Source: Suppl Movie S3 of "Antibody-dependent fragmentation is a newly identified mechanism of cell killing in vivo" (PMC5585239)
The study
The authors inject antibodies into living, anaesthetised mice and use spinning-disk confocal intravital microscopy of the exposed liver to study how invariant natural killer T (iNKT) cells in the sinusoids (the small liver blood vessels) respond, and what part Kupffer cells (macrophages resident in the sinusoids) play.

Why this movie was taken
It is the antibody-treated condition, to be compared with untreated and isotype-control mice. A CXCR6-GFP knock-in mouse received 200 μg of anti-CXCR3 antibody (clone CXCR3-173) intravenously, and imaging began immediately afterwards. Bright green: GFP+ cells, mostly iNKT cells (the paper estimates at least 60–80% in liver). Dull green: hepatocytes. Blue: PECAM-1, marking the sinusoid walls. Magenta: F4/80, marking Kupffer cells. Single panel. Stated timing is 4 frames per minute for 30 min; the file has 102 frames (about 96 distinct), so the exact time span is unsure. No clock is printed in the frames shown. Scale bar 25 µm.

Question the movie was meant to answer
How do the GFP+ cells move, change shape and interact with Kupffer cells after the antibody is injected?

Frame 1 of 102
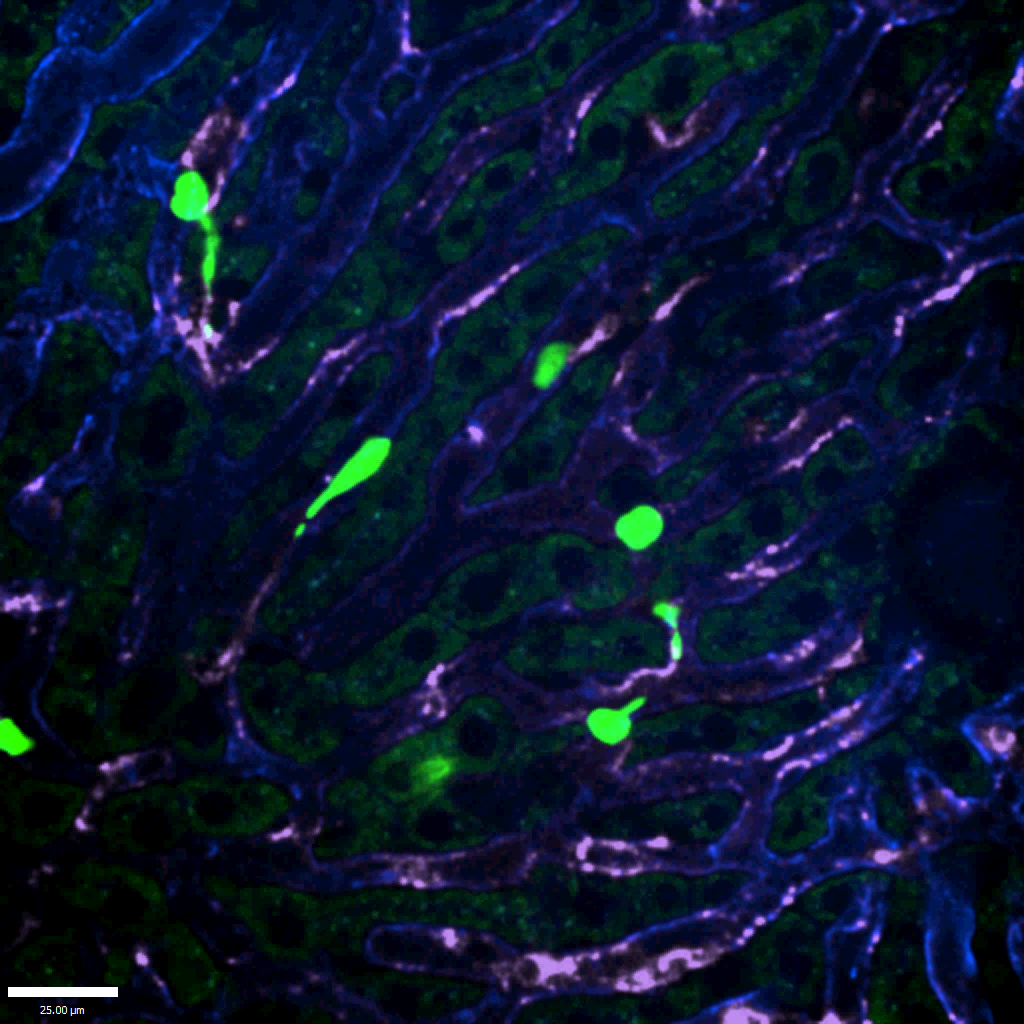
Liver sinusoids carry blood between plates of hepatocytes, whose dim autofluorescence surrounds dark nuclei, while PECAM-1 outlines the vessel walls. F4/80+ Kupffer cells sit along these walls, sampling the blood and extending processes through the lumen. The GFP+ lymphocytes, mostly iNKT cells, are known from other work to patrol sinusoids by random crawling at about 10 µm/min, independent of flow, and to slow or arrest when activated (PMC4438604). CXCR3 is a chemokine receptor found on iNKT cells, so the antibody may block it, signal through it, or coat the cells so that Kupffer-cell Fc receptors can grip them. The movie can test whether patrolling, shape and Kupffer contact change.

About eight GFP+ cells are in view, sparse and varied in shape. One is stretched to roughly 25 µm along its sinusoid, tapering into a thin tail like a crawling cell; others are compact, about 10 µm across, one with a short finger-like protrusion. Several already abut F4/80+ cells, including a narrow, segmented one whose signal overlaps a Kupffer process. Two GFP+ specks of 2–4 µm are already separate: one just behind the crawler's tail tip, one within the F4/80+ cluster below the upper-left cell. They may be pieces shed earlier or unrelated debris. A still cannot separate crawling from tethering, and with the antibody already injected this is not a clean baseline.

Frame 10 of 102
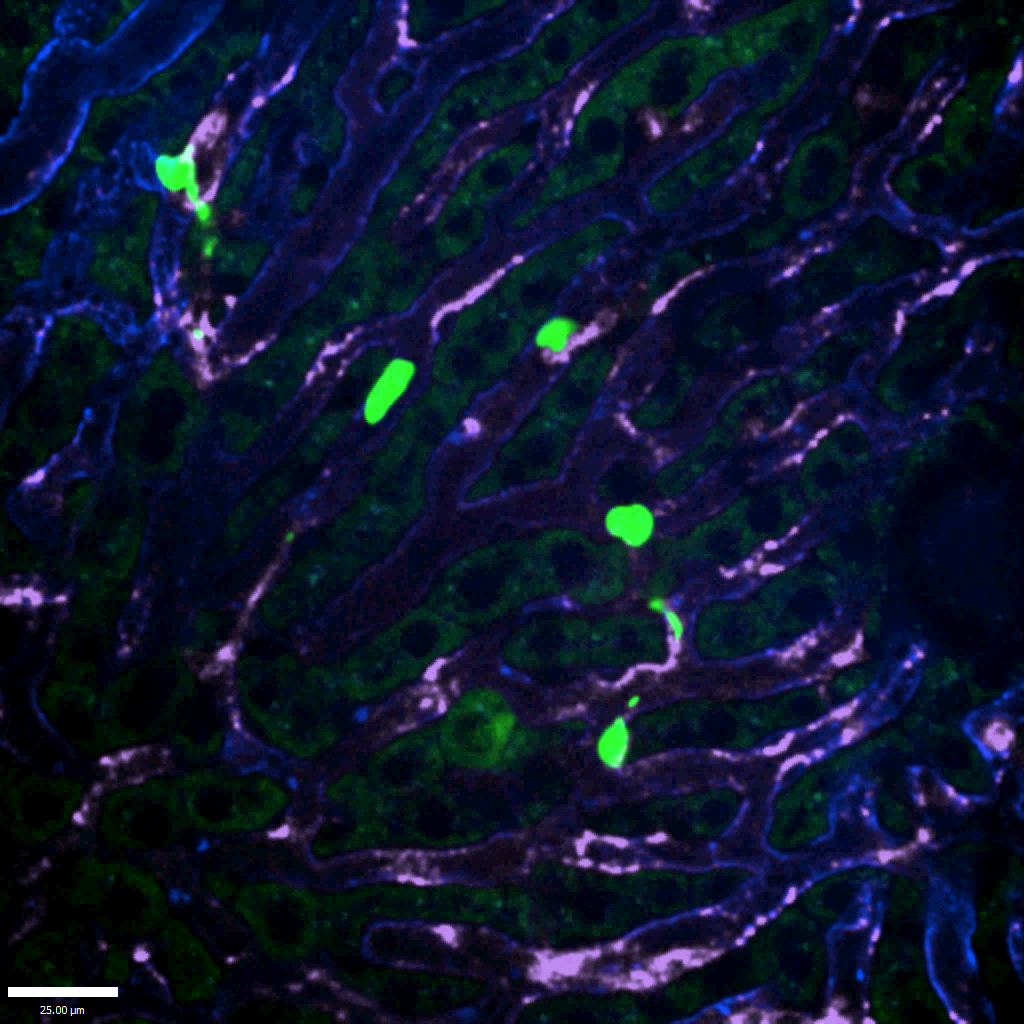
Shortly after antibody injection GFP+ cells keep crawling, and one sheds a piece. The long GFP+ cell pulls its tail forward and moves its body about 20 µm along the sinusoid, roughly 9 µm/min if the stated frame rate holds. Its front first splits into two lobes, perhaps probing two paths, then resolves into one blunt rod. A neighbour stretches, forks around the tip of an F4/80+ process and compacts against it, while the roundest cell stays put and only reshapes. The cell at the field edge leaves view.

The lowest cell loses its finger: the stalk thins and the tip, about 3 µm long, pinches off as a free GFP+ piece while the body draws away. The break lies in the sinusoid, not on strong F4/80 signal. The crawler's speck, already separate at the start, stays by a Kupffer process, and the tail of the cell at the upper-left Kupffer cluster shortens and beads. Adhesive tails may be tearing, or Kupffer Fc receptors may be holding antibody-coated membrane. F4/80 is re-imaged only about every fifth frame, so the exact moment of contact is approximate.

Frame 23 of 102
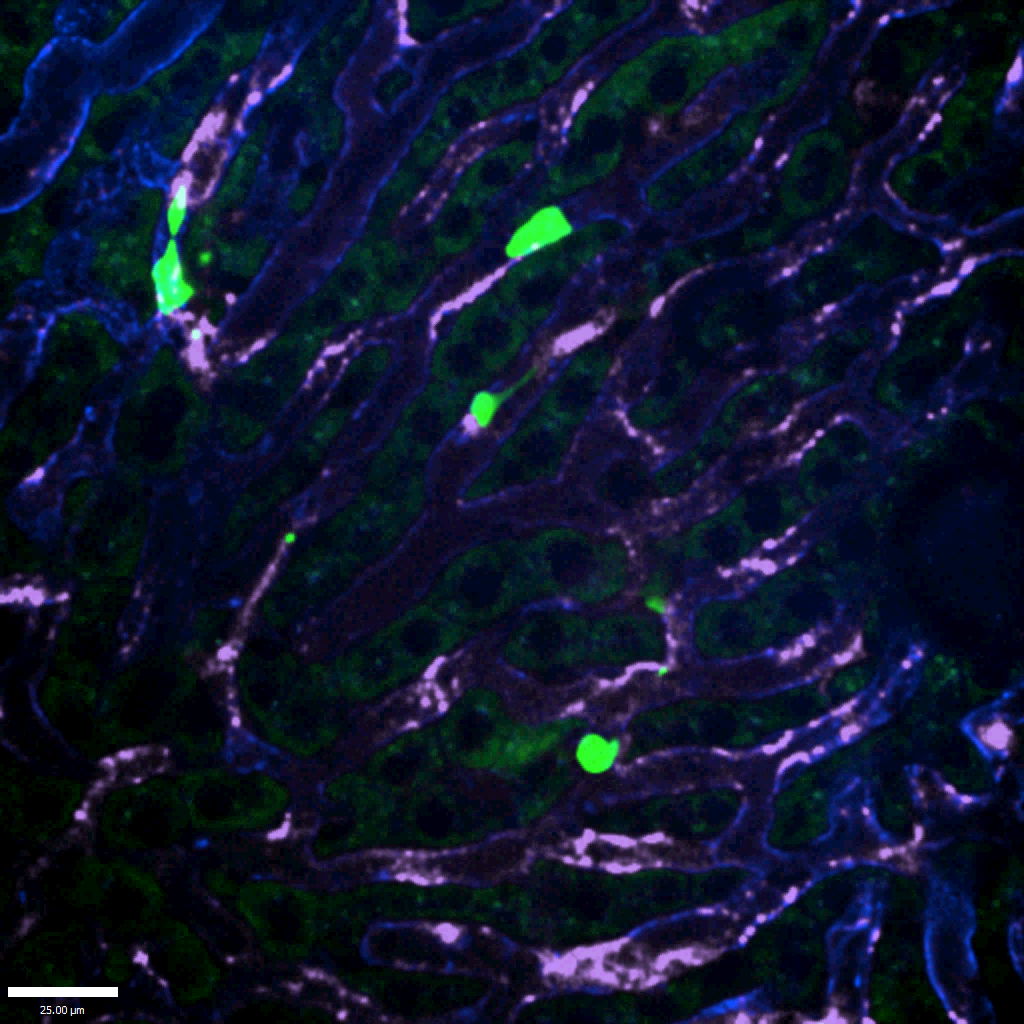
GFP+ cells are still motile, but contact with Kupffer cells affects them differently. The long crawler covers another 50 µm or so, roughly 15 µm/min at the stated timing, sliding along a Kupffer process and off its far end without arresting. The speck it left by the first Kupffer process is now about 90 µm behind, so a hidden link is unlikely and the piece is retained there.

The upper-left cell sheds its beaded tail: the tail thins away and leaves two GFP+ specks beside the Kupffer cell, while the body travels nearly 30 µm to the next Kupffer cluster. Its rear meanwhile lags on F4/80 signal, drawing the cell into a dumbbell about 30 µm long with a neck under 1 µm. The cell that had compacted against a Kupffer tip pulls about 25 µm away, drawing out a thin, fading tether that points back to that tip while its body meets another F4/80+ spot. Such tethers suggest local grip, perhaps Fc receptors on bound antibody, though ordinary adhesion could do the same.

The finger tip lost by the lowest cell moves about 10 µm through the sinusoid to an F4/80+ process, where it now sits. The segmented cell shrinks to one remnant, and the lowest cell rounds up in place. The roundest cell vanishes abruptly without residue, probably carried off by flow or out of focus.

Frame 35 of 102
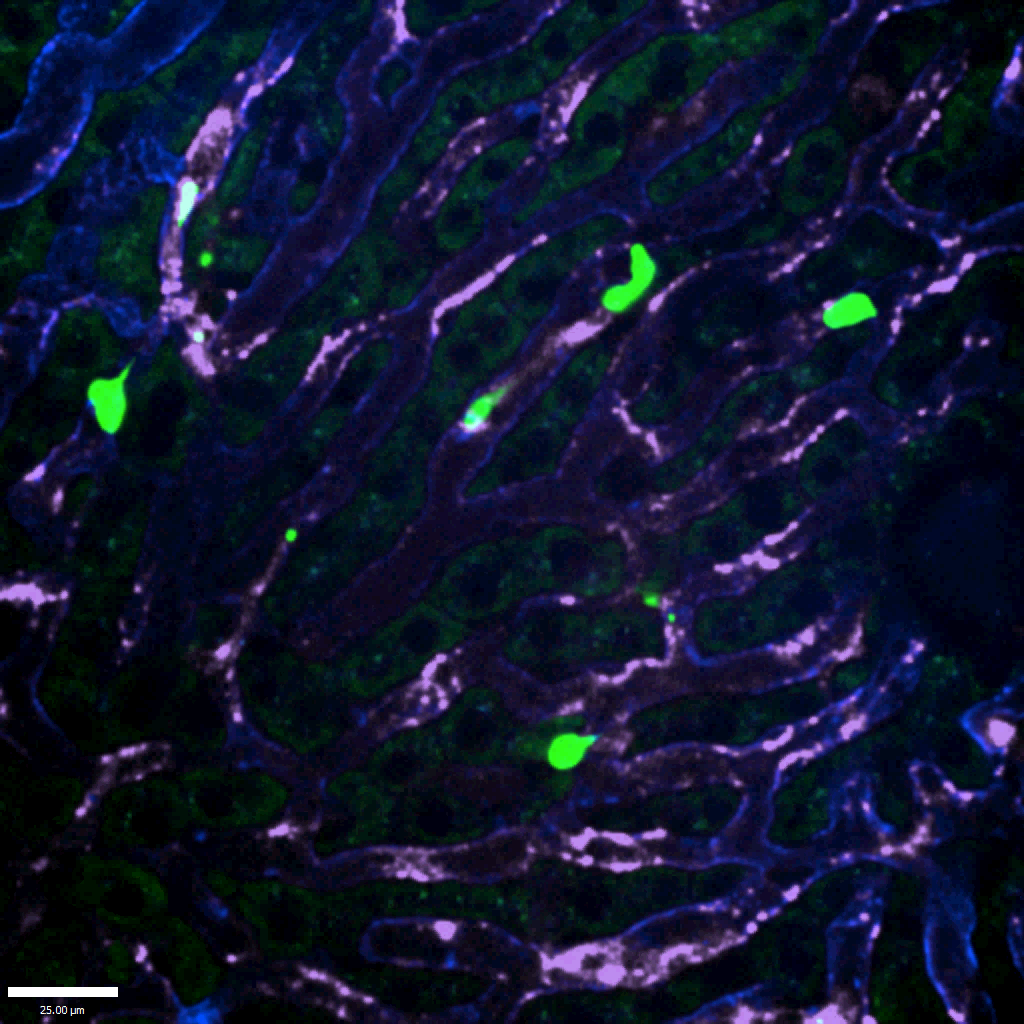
Kupffer cells now hold back large portions of GFP+ cells while the rest crawls on. The upper-left dumbbell parts at its thinned neck as this interval opens: about a quarter of its GFP+ area stays behind overlapping F4/80 signal, and the front body leaves the Kupffer cluster, drawing out a pointed tail, and ends about 50 µm from that rear lobe, which is roughly 10 µm long. One continuous neck had joined the two parts until it thinned away, so tearing under sustained grip fits much better than a second cell hidden behind, possibly through Fc receptors on antibody-coated membrane.

The finger tip shed by the lowest cell moves steadily another 12 µm or so along a Kupffer process, suggesting it is being carried on or inside the Kupffer cell, toward the remnant of the segmented cell. The first crawler's speck stays put.

The crawler remains motile: it turns at a junction, narrows to an hourglass, then slows as it bends toward another Kupffer cell. The tethered cell withdraws its tether yet stays docked on its F4/80+ spot. The lowest cell shifts only slightly, trailing a tip toward a Kupffer process. A compact GFP+ cell appears abruptly, probably delivered by flow or from another plane.

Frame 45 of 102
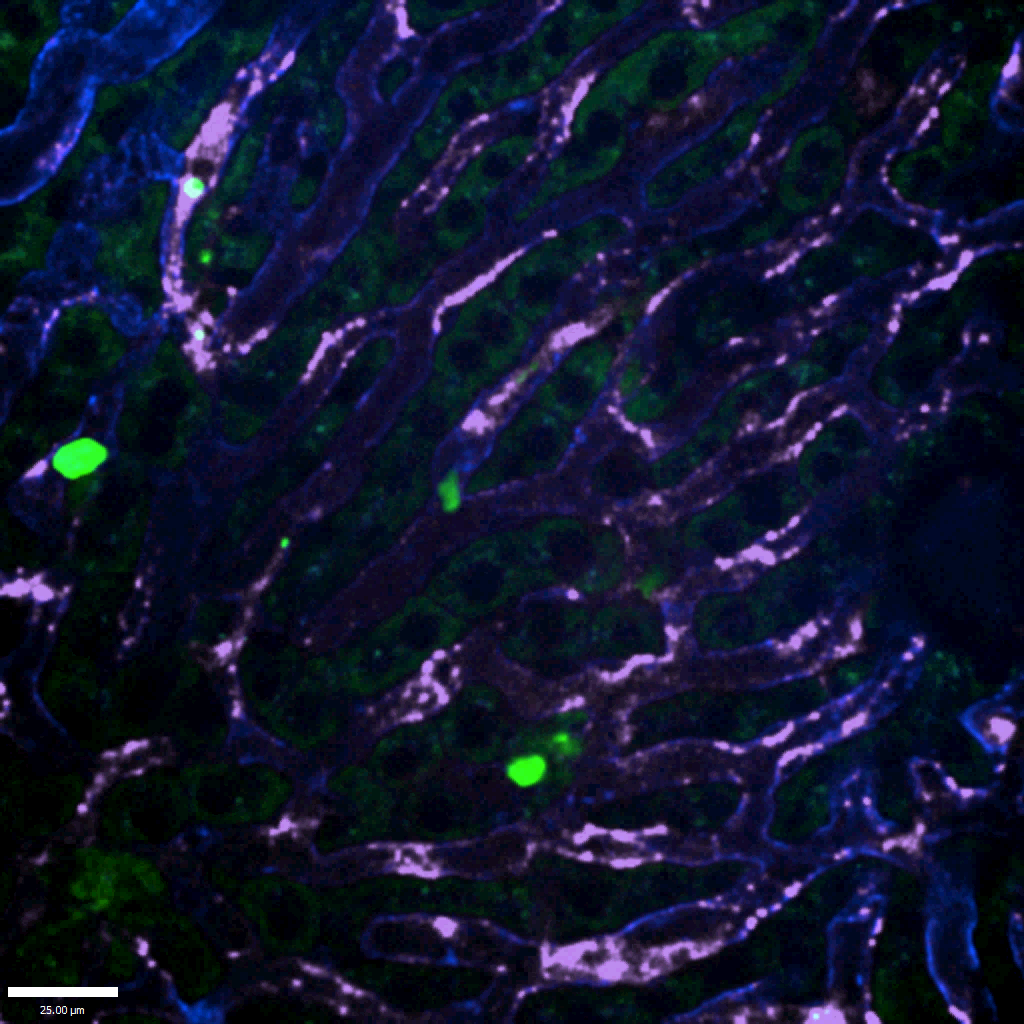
Kupffer cells keep the pieces they hold while the GFP+ cells stay motile. In the upper-left Kupffer cell, the retained lobe contracts to a spot about 4–5 µm across, smaller than a lymphocyte, which fits a torn-off piece. Its rounding, beside a dark round space in the F4/80 signal, may mean engulfment, though neither is proven. The front body that left it travels another 14 µm, loses its tail and rounds up beside a fresh F4/80+ spot. The fragment travelling along the other Kupffer process fades out, by leaving focus or by quenching inside the macrophage.

The lowest cell stretches, becomes two-lobed, then crawls about 10 µm away as a rounded body, leaving a dim lobe where its tip had pointed at the Kupffer process. This may be another torn piece, but an out-of-focus GFP+ cell had been closing in on it since early in the movie and could instead supply the second lobe.

Another GFP+ cell squeezes past its Kupffer cell and moves about 20 µm, so that docking was reversible. It dims, and the bent crawler shrinks to a sliver and disappears over several frames; both may be leaving the focal plane. The recently arrived compact cell vanishes abruptly, probably with flow.

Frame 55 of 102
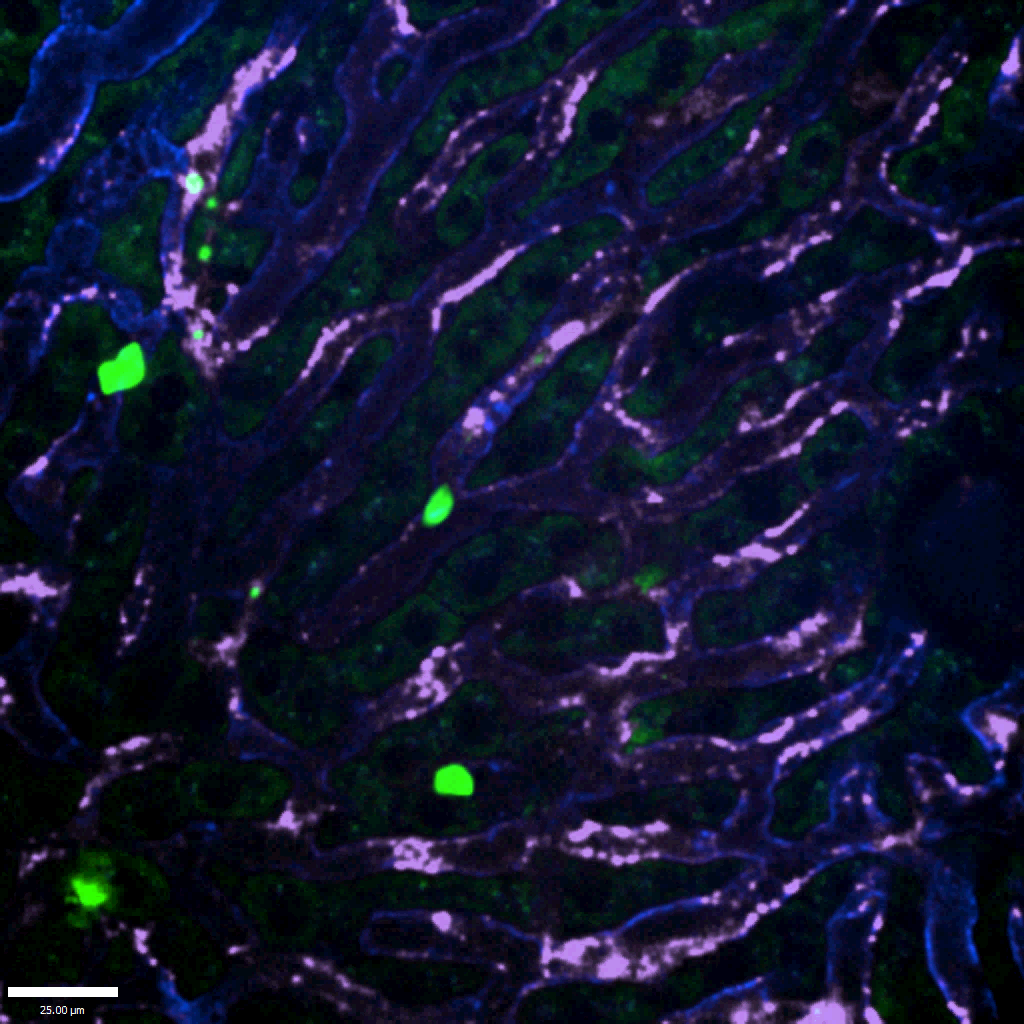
Kupffer contact still slows and deforms GFP+ cells without immobilising them. The rounded front body that had stopped beside an F4/80+ spot leaves it and crawls about 22 µm along its sinusoid, roughly 9 µm/min at the stated timing. The lowest cell crawls steadily for about 17 µm, staying compact. The dim lobe behind it fades out, and a few frames later a blurred GFP+ haze appears next to the neighbouring F4/80+ process; the lobe may have been a second cell moving in another plane, so neither tearing nor engulfment can be claimed for it.

The cell that squeezed past its Kupffer cell brightens again, so its dimming was a focus effect. It advances only about 4 µm, and a thin thread briefly links it back to that Kupffer cell before fading, consistent with local adhesion or Fc-receptor grip on its rear.

The first crawler's speck, long stationary, travels about 13 µm along a Kupffer process, probably on or inside the macrophage. The upper-left lobe stays compact, and the fainter of the two specks from that cell's shed tail comes back into view beside it. A GFP+ cell at lower left brightens gradually, probably rising into focus.

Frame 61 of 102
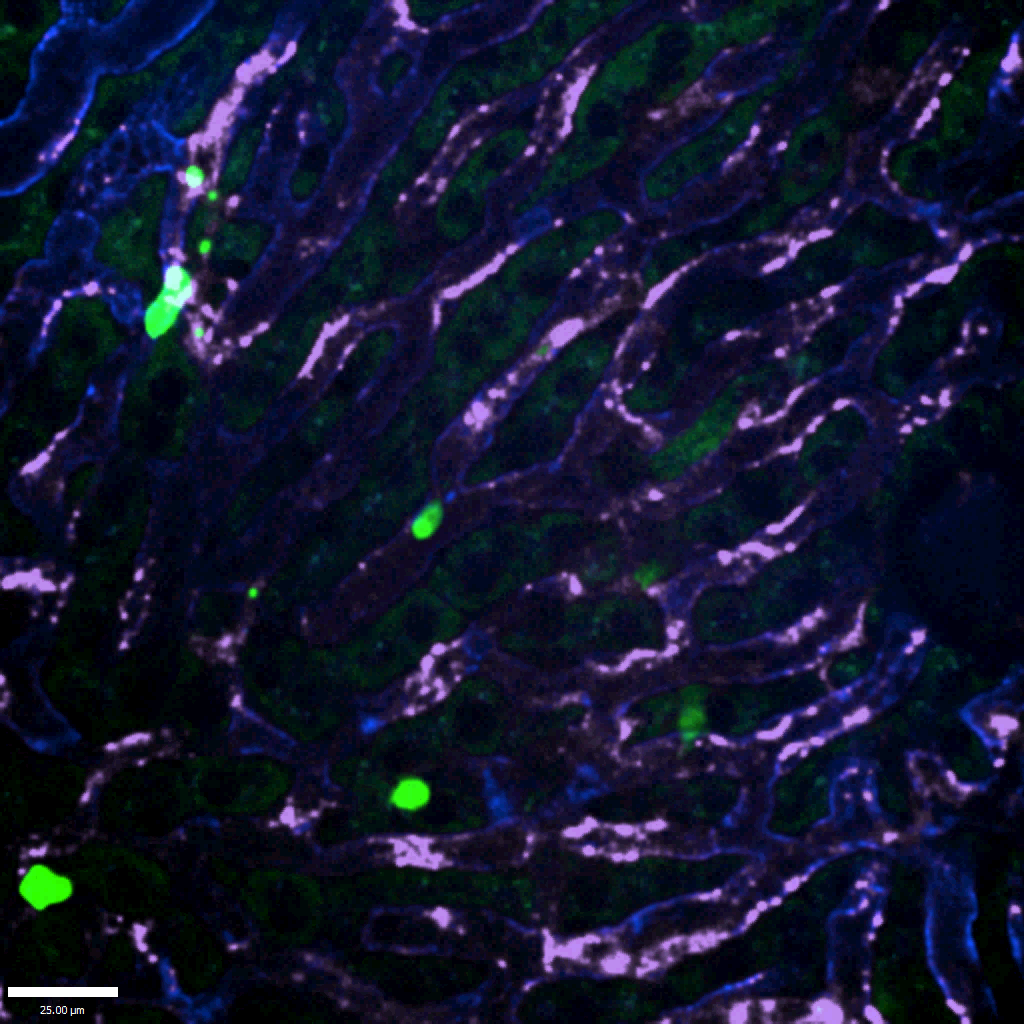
The GFP+ cells keep patrolling, and one engages the macrophage that earlier held its torn-off lobe. The front body that left the upper-left Kupffer cell has turned back, crawling about 18 µm in all (roughly 12 µm/min at the stated timing). It broadens and notches on reaching the F4/80+ surface, then pushes a narrow front into it, so the signals overlap along part of its length. So the earlier loss of material neither disabled the cell nor prevented renewed contact. Adhesion or Fc-receptor binding of its antibody coat could mediate the contact, and overlap alone does not show engulfment.

Away from thick F4/80 signal, the lowest cell rounds further yet still moves about 10 µm, while the cell that squeezed past its Kupffer cell creeps only 4–5 µm. The lower-left cell sharpens, confirming it rose into focus, then crawls about 10 µm, changing shape. Fragments on Kupffer cells mostly stay put, with no new tearing evident.

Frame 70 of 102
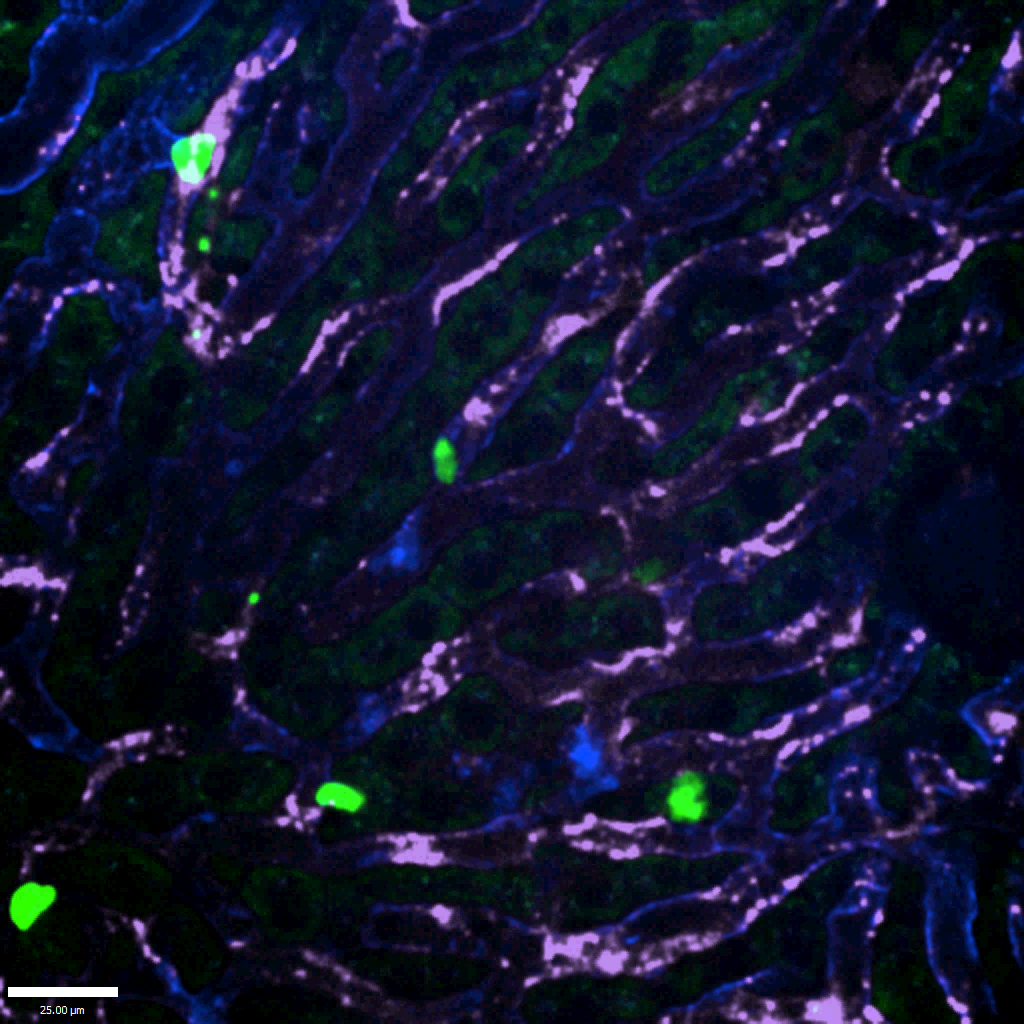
Kupffer contact still does not arrest the GFP+ cells; one crawls steadily along the macrophage that kept part of it. The upper-left cell glides about 33 µm over the F4/80+ surface, roughly 15 µm/min at the stated timing, then broadens and notches on top of its compact retained lobe. This sustained progress makes its earlier overlap a crawling contact, not engulfment. The lobe is no longer separable, so I cannot tell whether it is merely covered; nearby specks stay put.

The cell that squeezed past its Kupffer cell bends around the sinusoid junction and moves about 14 µm, apparently back toward that cell. The lowest cell elongates and crawls about 16 µm until its front touches an F4/80+ spot. A dim GFP+ cell crosses about 18 µm, joined for a few frames by a faint strand to its old position, and sharpens into a multi-lobed shape, probably one cell rising toward focus. The lower-left cell mainly reshapes.

Compact PECAM-1+ patches, faint at the previous vessel-wall exposure, now stand out in several sinusoids. PECAM-1 is imaged only about every ninth frame, so they built up over roughly two minutes rather than in an instant. The nearby walls stay sharp, so a focus shift alone is unlikely; accumulating cells, platelets or clumped label are possible. I see no new tearing.

